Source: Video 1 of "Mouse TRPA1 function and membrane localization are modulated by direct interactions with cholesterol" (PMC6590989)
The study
TRPA1 is a cation channel of sensory neurons that detects noxious chemicals. The authors ask whether it sits in particular membrane microdomains and whether cholesterol affects it, using live imaging, membrane fractionation, calcium imaging, patch clamp and mutants.

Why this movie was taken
It is part of the first, descriptive look at where the channel is in untreated living cells. A HEK293T cell (human embryonic kidney line) was transfected with mouse TRPA1 fused to mCherry (red) and stained with Alexa Fluor 488 cholera toxin subunit B, a lipid raft label (green); overlap looks yellow to orange. TIRF lights only a thin layer at the coverslip (expected decay length about 80 nm). The two colours were taken one after the other, not simultaneously. Single merged panel, 25 °C, one image every 500 ms, displayed with a 200 ms delay; many file frames are repeats. Total duration not stated. Printed scale bar 10 µm.

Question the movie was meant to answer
Where are the red and green signals near the cell's lower membrane, do they overlap or stay apart, and how does each behave over time?

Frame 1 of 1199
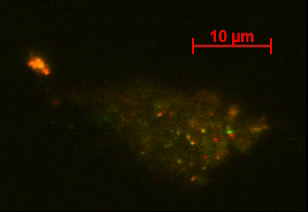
This HEK293T cell, which normally makes little or no TRPA1, is placing the introduced TRPA1-mCherry at or just above its lower membrane, partly alongside the raft label. TRPA1 is a tetrameric cation channel; in sensory neurons, irritants open it and let in calcium and sodium. Cholera toxin B binds the ganglioside GM1 on the outer leaflet, where cholesterol and sphingolipids can form small ordered domains. The experiment asks whether the channel shares such regions in an untreated cell.

At this moment both markers form a faint haze over the cell's adherent footprint, probably dispersed membrane molecules plus some out-of-focus light, with discrete puncta concentrated toward the broader end. Many puncta carry both markers and several are mainly TRPA1. The lower flank of the taper is instead relatively rich in toxin and holds a spot with little TRPA1. One strong toxin spot sits directly beside a TRPA1 spot, perhaps as separate neighbours, or as one carrier that moved between the sequential exposures. Beyond the taper, a patch about 3 µm across is rich in both; a very faint haze joins it to the cell, so it is probably a process tip.

The puncta could be membrane clusters, or vesicles within the evanescent field, since GM1-bound toxin is also endocytosed. Rafts are smaller than the optical resolution, so overlap shows proximity, not shared domains. Motion should help separate these options.

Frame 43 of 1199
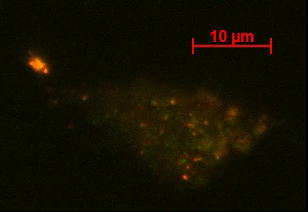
The cell keeps redistributing many TRPA1- and toxin-bearing puncta beneath a footprint that barely changes, which favours mobile vesicles over fixed membrane domains for this population. In the broad central region, few puncta can be matched to their earlier positions, and the strong toxin-TRPA1 pair has left its site. A punctum carrying both markers has appeared in the tapered part, either moved in laterally or risen into the evanescent field.

Side-by-side toxin and TRPA1 spots recur, with the offset pointing different ways, while the patch beyond the tapered end stays well overlapped. A fixed misalignment of the channels would not do this, so many pairs are probably single carriers moving between exposures, and some apparent separation is therefore a timing effect.

A slower population also exists. The diffuse patches near the broad end stay put, and a TRPA1-rich punctum at the lower margin stays within about 1 µm, perhaps tethered or docked. No fusion with the membrane is evident.

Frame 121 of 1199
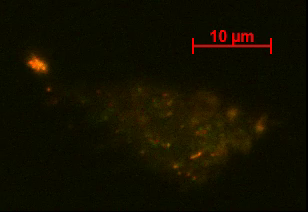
The cell now shows a carrier that keeps TRPA1 and the toxin together: near the lower margin, a compact punctum is succeeded by a rod about 1.5 µm long, which then holds its place and shape while neighbours change. Because it stays put through both exposures, its overlap is more trustworthy than that of fast puncta. It is probably a tubular endosome or transport carrier, although a short row of unresolved vesicles would look similar.

Meanwhile, a bright carrier travels inward from nearer the broad end. Its TRPA1 and toxin lie about 0.7 µm apart as it moves, with TRPA1 on the leading side; it then stops for a couple of seconds as one overlapping spot before its markers separate again and it is lost. One carrier that overlaps at rest and splits in motion supports the timing explanation.

The TRPA1-rich punctum at the lower margin shifted inward, faded and was lost, so its apparent docking was temporary. No spreading signal marks fusion, and withdrawal from the evanescent field is equally plausible. The broad-end patches persist, and the overall dimming may be bleaching.

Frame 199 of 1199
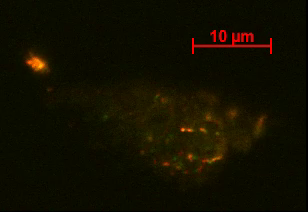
The cell now brings more TRPA1 and toxin to its lower surface in bright, elongated carriers. These gather in the broad half while the tapered part loses most of its brighter puncta. They brighten as the haze stays weak, so bleaching cannot explain the change; carriers probably move closer to the coverslip or accumulate cargo.

The earlier rod stays within about 1 µm of its site for the whole interval, some 13 s. It briefly lengthens, then shortens to a compact spot that still holds both markers, so it is a tethered, shape-changing carrier and its overlap is not a timing effect. Beside it, a compact bright spot gave way to another rod, now part of a line about 2.6 µm long. In the centre, a single overlapping spot was followed by short rods, then by a beaded row about 3 µm long. The toxin first lay at one end of that row, but the beads now carry both markers, which fits carriers moving along a shared line between exposures.

The lines suggest microtubule tracks or beaded tubular endosomes, though motion blur could stretch the fast ones. Neither fission nor fusion is resolved.

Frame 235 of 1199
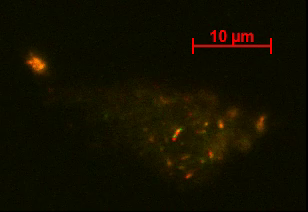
The cell holds a two-bead TRPA1 and toxin carrier in place, then mobilises it, which gives the best evidence so far that marker separation can come from movement. While the central pair stayed put its markers largely overlapped, but once it tilted and shifted toward the lower margin, TRPA1 and toxin came to alternate along it. The same two beads displaced between exposures would produce this; sorting of cargo along a tubule is possible but less likely, as the change coincides with motion.

The third bead of that row left toward the broad end, its TRPA1 leading its toxin. It stretched into a streak that curved along the broad-end side, and within about 2 s a spot carrying both markers had settled there, probably the same carrier after a run of 2-3 µm. The row was therefore not one lasting tubule: it was separate carriers, perhaps on one microtubule, or a tubule that divided. The line near the lower margin also broke up into scattered spots.

The patch at the tip has brightened, perhaps through delivery or closer contact with the glass. No fusion is resolved.

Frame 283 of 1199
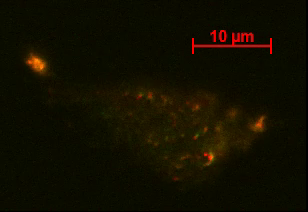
The cell appears to route TRPA1 and toxin along its lower margin toward the broad end, where they collect. The central two-bead carrier shifts slightly, then gives way to a toxin spot trailing a TRPA1 spot, beside a beaded row over 4 µm long. That row is soon lost. A TRPA1-rich streak, a rod and then two overlapping spots follow, each nearer the broad end, before a bright hooked cluster forms there. This fits successive carriers on a curved microtubule, though one carrier cannot be followed throughout. The cluster may be a sorting endosome or carriers queued at a track end.

Two other carriers stay tethered. One near the broad end pivots about its site with its markers overlapped, until an offset pair appears beside it. A rod at the lower margin holds, then dims. The earlier persistent broad-end spot is gone, so it was only paused. The tip patch gains an inward lobe, perhaps by cargo arrival. No fusion is resolved.

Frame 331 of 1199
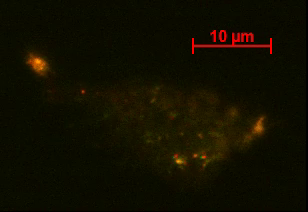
The cell draws the hooked cluster out into a TRPA1 and toxin line about 3 µm long and moves it back from the broad end, so the cluster was not the end stop I suggested. The leading end travels about 3 µm along the lower margin before the line gives way to two groups about 2.5 µm apart. This fits a motor-pulled tubular endosome that divided, but separate carriers sharing a microtubule remain possible.

TRPA1 leads and toxin trails as the line starts and again as it breaks up. It also led on the earlier bead moving the opposite way, which suggests toxin was imaged first, with motion causing the offset.

In the tapered part, a TRPA1-rich spot appears, moves about 1.2 µm outward and then stays put for several seconds. It holds weak but detectable toxin, with a TRPA1-to-toxin ratio about three times that of a typical punctum. Timing cannot explain this lasting imbalance. It is perhaps a secretory carrier with little GM1-bound toxin, or a mixed endosome loaded mainly with channel. No fusion is resolved.

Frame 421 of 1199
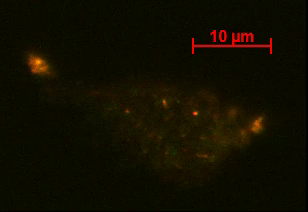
The cell disperses the carriers along its lower margin while another TRPA1 and toxin carrier travels through the centre. The two separated groups became short rods, then a beaded row about 4 µm long, so the split I read as possible tubule division looks more like separate carriers regrouping on one path. Next, toxin lay mid-row with TRPA1 toward both ends, as if carriers were diverging between exposures; the row was then lost, by sideways movement or withdrawal from the evanescent field. A faint rod now occupies the same line, suggesting a reused track.

The central carrier first lingered with its markers together, then advanced about 2.5 µm toward the broad end. TRPA1 led toxin by about 0.5 µm as it set off, and the two now largely overlap again. This supports toxin-first imaging and probably microtubule transport.

The toxin-poor TRPA1 spot in the tapered part vanished; a similar one reappeared briefly nearby, so its docking was not lasting. No fusion is resolved.

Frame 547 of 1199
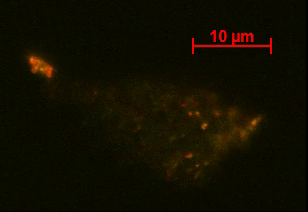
The cell sends TRPA1 and toxin through a small central area along different lines, and carriers meet there. The carrier that had stopped there stayed put until a TRPA1 rod with toxin trailing end to end, about 3 µm in all, ran inward from the broad end at roughly 3 µm/s and reached it. The two then formed one bent cluster with both markers, which held together for a few seconds before rearranging; they may have met at a microtubule crossing or docked onto a common endosome. A second TRPA1-toxin streak followed, roughly perpendicular to the first. If toxin was imaged first, both streaks are moving carriers; several puncta now overlap well, perhaps because they have slowed.

The broad-end patch held for most of the interval, then narrowed to a point, so it is not as fixed as I described; the edge probably changed shape or glass contact. The patch beyond the tapered end gradually spread toward the cell and resolved into lumps, too slowly for exposure timing to explain. Both markers persist in it and their balance changes little, so redistribution of shared membrane or changing contact explains it better than toxin bleaching. No fusion is resolved.

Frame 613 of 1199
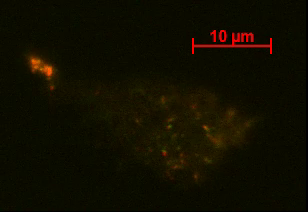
The cell moves one central TRPA1-toxin carrier inward, away from the broad end, by about 3 µm in 5 s, slowly at first and then faster. Its markers overlap when it pauses, and TRPA1 lies on the leading side as it moves, again consistent with toxin-first imaging. A TRPA1-rich spot nearer the centre, which also holds toxin, keeps its site for most of the interval; it then leaves about 1.5 µm toward the lower margin with toxin trailing, so probably a tether was released.

A punctum near the lower margin stays put for about 4 s with both markers, its toxin share varying around that of a typical carrier, then fades in both. It is probably another tethered carrier rather than a toxin compartment.

The point of the broad end loses its signal while haze over the cell centre is steady, so local lifting or retraction is likelier than bleaching. Beyond the tapered end, a TRPA1-rich spot emerges on the faint haze between patch and cell body, which favours a connected process tip over a shed fragment. No fusion is resolved.

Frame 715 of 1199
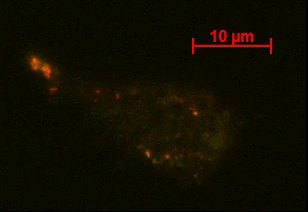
The cell pulls in or lifts its broad end: the adherent haze retreats about 2 µm in 8.5 s and its pointed outline becomes rounded. Haze in the cell centre stays steady, which argues against bleaching.

Carriers keep moving beneath. The one I described stepping inward is followed further: it pauses, returns about 1 µm toward the broad end with TRPA1 leading, holds still with its markers overlapped, then reverses with TRPA1 on the opposite side. One carrier doing this fits bidirectional microtubule motors and toxin-first imaging. A separate rod nearer the broad end moves about 1.5 µm toward it, brightens twofold and is lost in the haze. Along the lower margin, TRPA1-led pairs advanced about 2 µm toward the tapered end.

Two carriers instead stayed tethered, one near the upper margin, the other near the lower. Their markers overlapped while they held still, so this co-localisation is not a timing effect, although the upper one finally shifted about 0.5 µm.

TRPA1-rich puncta brighten in the tapered part, one of them at a site where a faint spot had already sat for some time. No fusion is resolved.

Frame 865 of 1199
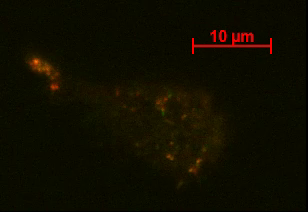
The cell tethers several TRPA1-toxin carriers beneath its lower membrane while its broad end withdraws a further 1.5-2 µm, more slowly than before. As the margin pulls back, a thin adherent strand carrying both markers appears at the lower margin, probably a retraction fibre.

Near the lower margin, a bright pair separates into two compact spots about 1.4 µm apart that then hold position with their markers overlapped. This is further co-localisation that exposure timing cannot explain. One then fades and is lost; the upper-margin carrier also dims in place before vanishing, without a spreading signal to indicate fusion. A third carrier joins this pair from the tapered side, then runs on toward the broad end as a TRPA1 streak trailed by toxin. A row of overlapping carriers later lies there, perhaps on a shared microtubule. A curved group about 2.7 µm long has newly appeared near the upper margin, with toxin at both ends and TRPA1 between. If toxin was imaged first, carriers may be converging, though sorting within one endosome is possible.

Beyond the tapered end, the patch breaks into finer lumps and nearly joins its persistent TRPA1-rich neighbour, further favouring a process tip connected to the cell. That neighbour's marker imbalance is too lasting to be a timing effect.

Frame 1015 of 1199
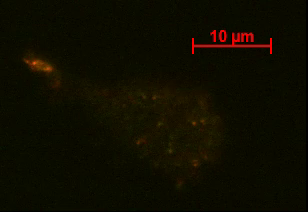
The cell sends one strong TRPA1-toxin carrier along its lower margin before fewer bright carriers remain. Near the broad end, the paired spots gave way to a line with toxin between TRPA1 ends, then a bright curved rod. The rod moved about 3 µm toward the tapered end in stages: TRPA1 led and toxin trailed as it set off, the markers overlapped while it paused for about a second, and TRPA1 led again before it was lost. One carrier showing both states fits toxin-first imaging. It left without spreading signal, so withdrawal or onward transport is as plausible as fusion.

A spot toward the broad end held its markers together for about the last half of the interval, drifting only about 0.7 µm, so it is probably tethered. Centrally, a punctum with a somewhat higher toxin share than most lingered for 5 s, perhaps an endosome. In the tapered part, a TRPA1-rich rod lengthened to about 2 µm, then slid away with TRPA1 leading and toxin trailing. It therefore carries toxin too, which weakens a purely secretory reading.

Beyond the taper, the patch became a compact streak while its TRPA1-rich neighbour faded. Haze still links them to the cell, so local lifting or cargo movement explains this better than detachment. The broad end has nearly stopped withdrawing.

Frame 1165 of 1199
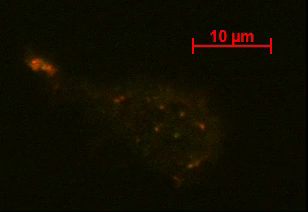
The cell holds several TRPA1-toxin carriers at fixed sites while reshaping one of them, and its broad end no longer withdraws. Near the broad end's lower side, a small spot keeps its site, grows into a ring-like cluster about 1.4 µm wide, then becomes two adjacent short rods and finally one line about 2 µm long. This could be a sorting endosome drawn into tubules, or arriving vesicles regrouping on a track; the resolution cannot decide.

A TRPA1-rich spot with some toxin stays tethered at the base of the thin strand on the lower margin. It loses about two thirds of its signal without spreading, then partly returns roughly 0.6 µm away, so a shift in height or position is likelier than fusion. A central spot nearly fades, then a spot at about the same site is less TRPA1-rich, perhaps a replacement carrier or exchanged cargo. Nearby, a spot carrying both markers lingers as its TRPA1 weakens relative to toxin, which fits bleaching or sorting as well as a toxin-rich compartment.

A TRPA1-rich rod now sits where the taper meets the body. The TRPA1-rich neighbour of the distant patch briefly brightened again, so its fading was not a steady loss, and the patch has widened into lumps.

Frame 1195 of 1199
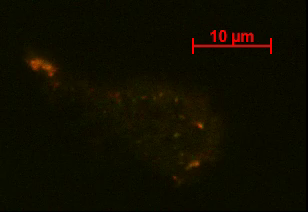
The cell ends the movie with long-lived TRPA1-toxin carriers at the broad end, while smaller central ones leave the evanescent field. The spot beside the broad-end edge stays within about 0.5 µm, keeps both markers and brightens by about half, so it is probably tethered and gaining cargo or moving closer to the glass. The nearby line shortens slightly into a thicker rod, with its brightest part shifting toward that edge, as if cargo moved within a tubule or vesicles bunched on a track. A central spot with a relatively high toxin share, though it also carries TRPA1, and a TRPA1-rich spot at the lower margin hold their sites; exposure timing explains these lasting differences in marker balance poorly.

Two central spots dim nearly in place. The TRPA1-rich rod at the taper also dims, then gives way to broader, weaker TRPA1 lumps at its site. This could be local release into the membrane, but dispersal into vesicles looks similar, so fusion remains unproven.

Small puncta now line the upper margin. Overall, TRPA1 and toxin often travel and pause together, but this proximity includes probable endosomes and cannot by itself establish shared rafts.

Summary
An untreated HEK293T cell carries TRPA1-mCherry and GM1-bound toxin near its lower membrane in two forms: a weak haze, probably dispersed membrane molecules, and bright mobile puncta, rods and rows, probably vesicles and tubular endosomes moving on microtubules. No clock is shown; the file holds 200 distinct images, each repeated about six times, so at 500 ms the movie covers about 100 s.

At frame 1, mixed puncta crowd the broad half. By frames 199–235 the carriers are brighter and elongated, and between frames 283 and 421 they form clusters and lines along the lower margin, then disperse. Some carriers move micrometres, others pause, carriers meet in the centre (frame 451), and one central carrier reverses (frames 613–685). The broad end withdraws or lifts by 5–6 µm between about frames 540 and 1000, fastest around frames 600–715, then stops; steady central haze rules out bleaching as the cause. A thin strand, probably a retraction fibre, is left at the lower margin from about frame 841. The patch beyond the taper becomes lumpy. By frame 1195 fewer bright carriers remain, mostly near the broad end. No fusion with the membrane is resolved.

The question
The movie answers partly. TRPA1 and toxin both occupy the haze, mobile carriers and the distant patch. Overlap is clearest in carriers that hold still (frames 121–199, 865). Moving carriers often show TRPA1 ahead of toxin (frames 331, 421, 979). Across the whole movie each TRPA1 image matches the following toxin image better than the preceding one (mean correlation 0.71 against 0.57), so toxin was almost certainly recorded first and much apparent separation is motion between exposures. Some imbalance lasts and is probably real: the lower flank of the taper, with a toxin-rich spot fixed there for about 20 s (frames 1–235), and TRPA1-rich spots in the taper and near the patch (frames 331, 865), which still hold some toxin. Overlap is thus substantial but incomplete. It shows proximity below the optical limit, not raft residence. Surface membrane cannot be cleanly separated from endosomes, and the toxin itself can cluster GM1 and stabilise ordered domains (PMC8402489).

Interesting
1. Shared carriers travel, pause and reverse (frames 421–715). TRPA1 may enter toxin-labelled endosomes and recycle; in other cells the toxin does reach early and recycling endosomes (PMC8402489). I am fairly confident of transport, less of endosomes. Test: image both colours simultaneously with Rab5, Rab11 and a microtubule marker, then add nocodazole or dynamin inhibition.

2. TRPA1-rich carriers with little toxin appear in the taper (frames 331, 715, 907); one gives way to weaker lumps (frame 1195). They may be secretory carriers delivering new channel; in sensory neurons TRPA1 reaches the surface in vesicles (PMC4758037). Confidence is low, because fusion was not seen and at least two carried detectable toxin. Test: pHluorin on an extracellular TRPA1 loop, with synchronised release from the ER.

3. The distant patch stays rich in both markers and grows lumpy, extending toward the cell while the opposite end retracts (frames 421–865). Faint haze joins it to the taper throughout, so it is probably an adherent process tip rather than a shed fragment. Whether it gathers channel or simply lies closer to the glass is unknown. Test: a volume dye, photobleaching of the patch, and interference reflection or paxillin imaging to separate contact from enrichment.

